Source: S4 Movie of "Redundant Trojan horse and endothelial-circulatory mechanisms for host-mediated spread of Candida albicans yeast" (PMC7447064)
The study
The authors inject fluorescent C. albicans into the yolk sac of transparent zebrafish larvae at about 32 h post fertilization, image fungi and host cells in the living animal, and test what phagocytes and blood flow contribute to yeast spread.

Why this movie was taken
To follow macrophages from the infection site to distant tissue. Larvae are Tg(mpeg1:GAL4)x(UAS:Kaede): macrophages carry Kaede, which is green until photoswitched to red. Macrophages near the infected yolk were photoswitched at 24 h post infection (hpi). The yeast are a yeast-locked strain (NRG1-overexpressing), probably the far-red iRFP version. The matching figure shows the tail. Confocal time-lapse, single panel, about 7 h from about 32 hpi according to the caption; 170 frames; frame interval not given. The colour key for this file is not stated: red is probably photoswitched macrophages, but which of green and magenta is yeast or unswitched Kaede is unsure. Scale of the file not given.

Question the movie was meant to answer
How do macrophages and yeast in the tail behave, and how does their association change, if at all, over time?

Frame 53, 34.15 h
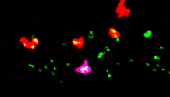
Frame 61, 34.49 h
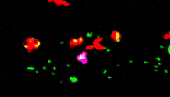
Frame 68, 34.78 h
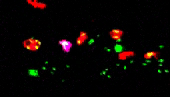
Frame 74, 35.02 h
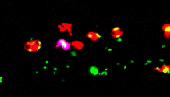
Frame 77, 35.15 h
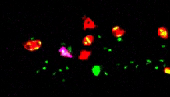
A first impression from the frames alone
Bodies already saturated with yeast signal enter when the local tail has few yeast to offer. Seen: from about 34.07 h, macrophage-sized bodies enter already filled with yeast-channel signal, crawl with changing shape and leave former yeast sites empty (34.98 and 35.27 h). Field macrophages then show only one to a few yeast spots each, and only about 20 free yeast are in view. Inference: these cells were probably loaded elsewhere, which would make them heavier carriers than the photoswitched macrophages being followed. Their smooth, even fill also differs from the clumpy yeast in macrophages, so alternatives are degraded yeast protein spread through the cell, or a phagocyte with its own signal in this channel. UAS transgenes can be silenced in some cells, so a Kaede-negative macrophage is as possible as a neutrophil.

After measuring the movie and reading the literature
Unlabelled cell-sized bodies full of yeast signal
In the tail of one infected fish larva, two cell-sized bodies without the macrophage label enter the view already full of yeast signal and change shape as they move, but the movie cannot show which cells they are, where they were loaded, or whether they pick up the yeast stuck there.

Two cell-sized bodies without the macrophage label enter this tail field already full of yeast signal, at frames 51 and 62; a third, at frames 60-73, may be the first one again. Three things cannot be tested in this file: which cells they are, whether the signal is whole yeast, and where they were loaded. One thing could be tested and failed: that they leave yeast sites empty. The yeast row under body B loses about 70% of its area, but 8 of 46 comparison sites lose as much.

The colour key of Fig 2 makes green yeast, magenta the switched macrophage and red the non-switched macrophages. Only one cell here is magenta, so the first reader's comparison with photoswitched macrophages really concerns non-switched ones.

What holds is the following. Body B shows equal, low red and blue in 13 of 13 frames, as colour leakage would. It carries more yeast signal than the heaviest separate macrophage in 18 of 18 frames; A does so in 7 of 7 and C in 13 of 14. B arrives with about a third as much signal as the whole field held at frame 49. A and B move about 7-8 px per frame and change shape. What speaks against a special class is that later in the movie 54% of macrophage observations match A and 39% match C; only B stands out, with 2%.

The smooth fill is no argument for diffuse yeast protein. Much of each body is clipped, and the texture overlaps that of loaded macrophages. In S3 one similar, nearly stationary body looks even while bright and granular when it dims, which suggests packed yeast there.

A phagocyte without Kaede is the best reading, at about 70%. A neutrophil is slightly favoured, since the larva has no neutrophil reporter and the authors mention neutrophils with tail yeast in S3-S5. Their signal in S1 could be bleed-through. A macrophage that lost its label is a close rival, known from mycobacterial infection. A clump of yeast moved from outside is not excluded. Both bodies enter from the tail-tip side, so loading at the yolk is not shown.

The paper does not describe these bodies in the passages read, and Fig 2C shows the S3 one without comment. Yeast-carrying macrophages and neutrophils are its subject, and fungus-laden zebrafish neutrophils are known. What remains new is small: 2-3 unlabelled, yeast-filled bodies in one larva and one in another, a reminder that the macrophage label may miss some carriers.

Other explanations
1. Macrophage with silenced or lowered Kaede, about 30%. For: mpeg1 reporters fade in macrophages infected with mycobacteria (PMC4596833); UAS lines can be mosaic. Against: late macrophages as loaded as A or C still show red here; the report is for another pathogen and later days.
2. Extracellular yeast clump moved by flow or pushed by a macrophage, about 15%. For: a red cell touches B around frames 65-71; C rests and jumps 20-24 px. Against: B travels on after contact and changes shape.
3. Host cell with its own or diffuse far-red signal, about 15%. For: even fill. Against: the evenness is largely clipping; the S3 body is granular. Not excluded in S4.
4. Filled from local yeast just before entry: not seen for A or B, full on the first frame. Local filling of C from the patch at frames 50-59 remains possible.
5. Photoswitched carrier: no blue above leakage in B.

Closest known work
Nearest: PMC7447064 (source, opened in part): macrophages and neutrophils with yeast, and transport inside phagocytes; left as new is only that 2-3 Kaede-free, yeast-filled bodies pass through S4. PMC6746390 (passages opened): conidia-laden zebrafish neutrophils hand fungus to macrophages; other fungi, early times, no such transfer shown here. PMC4596833 (passages opened): mpeg1 label lost in infected macrophages; mycobacteria. PMC6520444 (passages opened): neutrophils and macrophages with Candida in zebrafish; no such bodies in those passages. PMC3430864 (search opening only): release of C. albicans from cultured macrophages.

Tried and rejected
Uptake at the yeast row: my first reading (two-thirds loss against one control row) did not survive a 46-site comparison. 'Heavier carriers' for all bodies: fails against late macrophages for A and C. Texture as evidence of diffuse signal: clipped. S1 signal as proof of neutrophils: possible bleed-through; S2 and S18 uninformative because yeast is drawn in green plus blue. Left control row: beside body C, not clean. One A-to-C track: ambiguous.

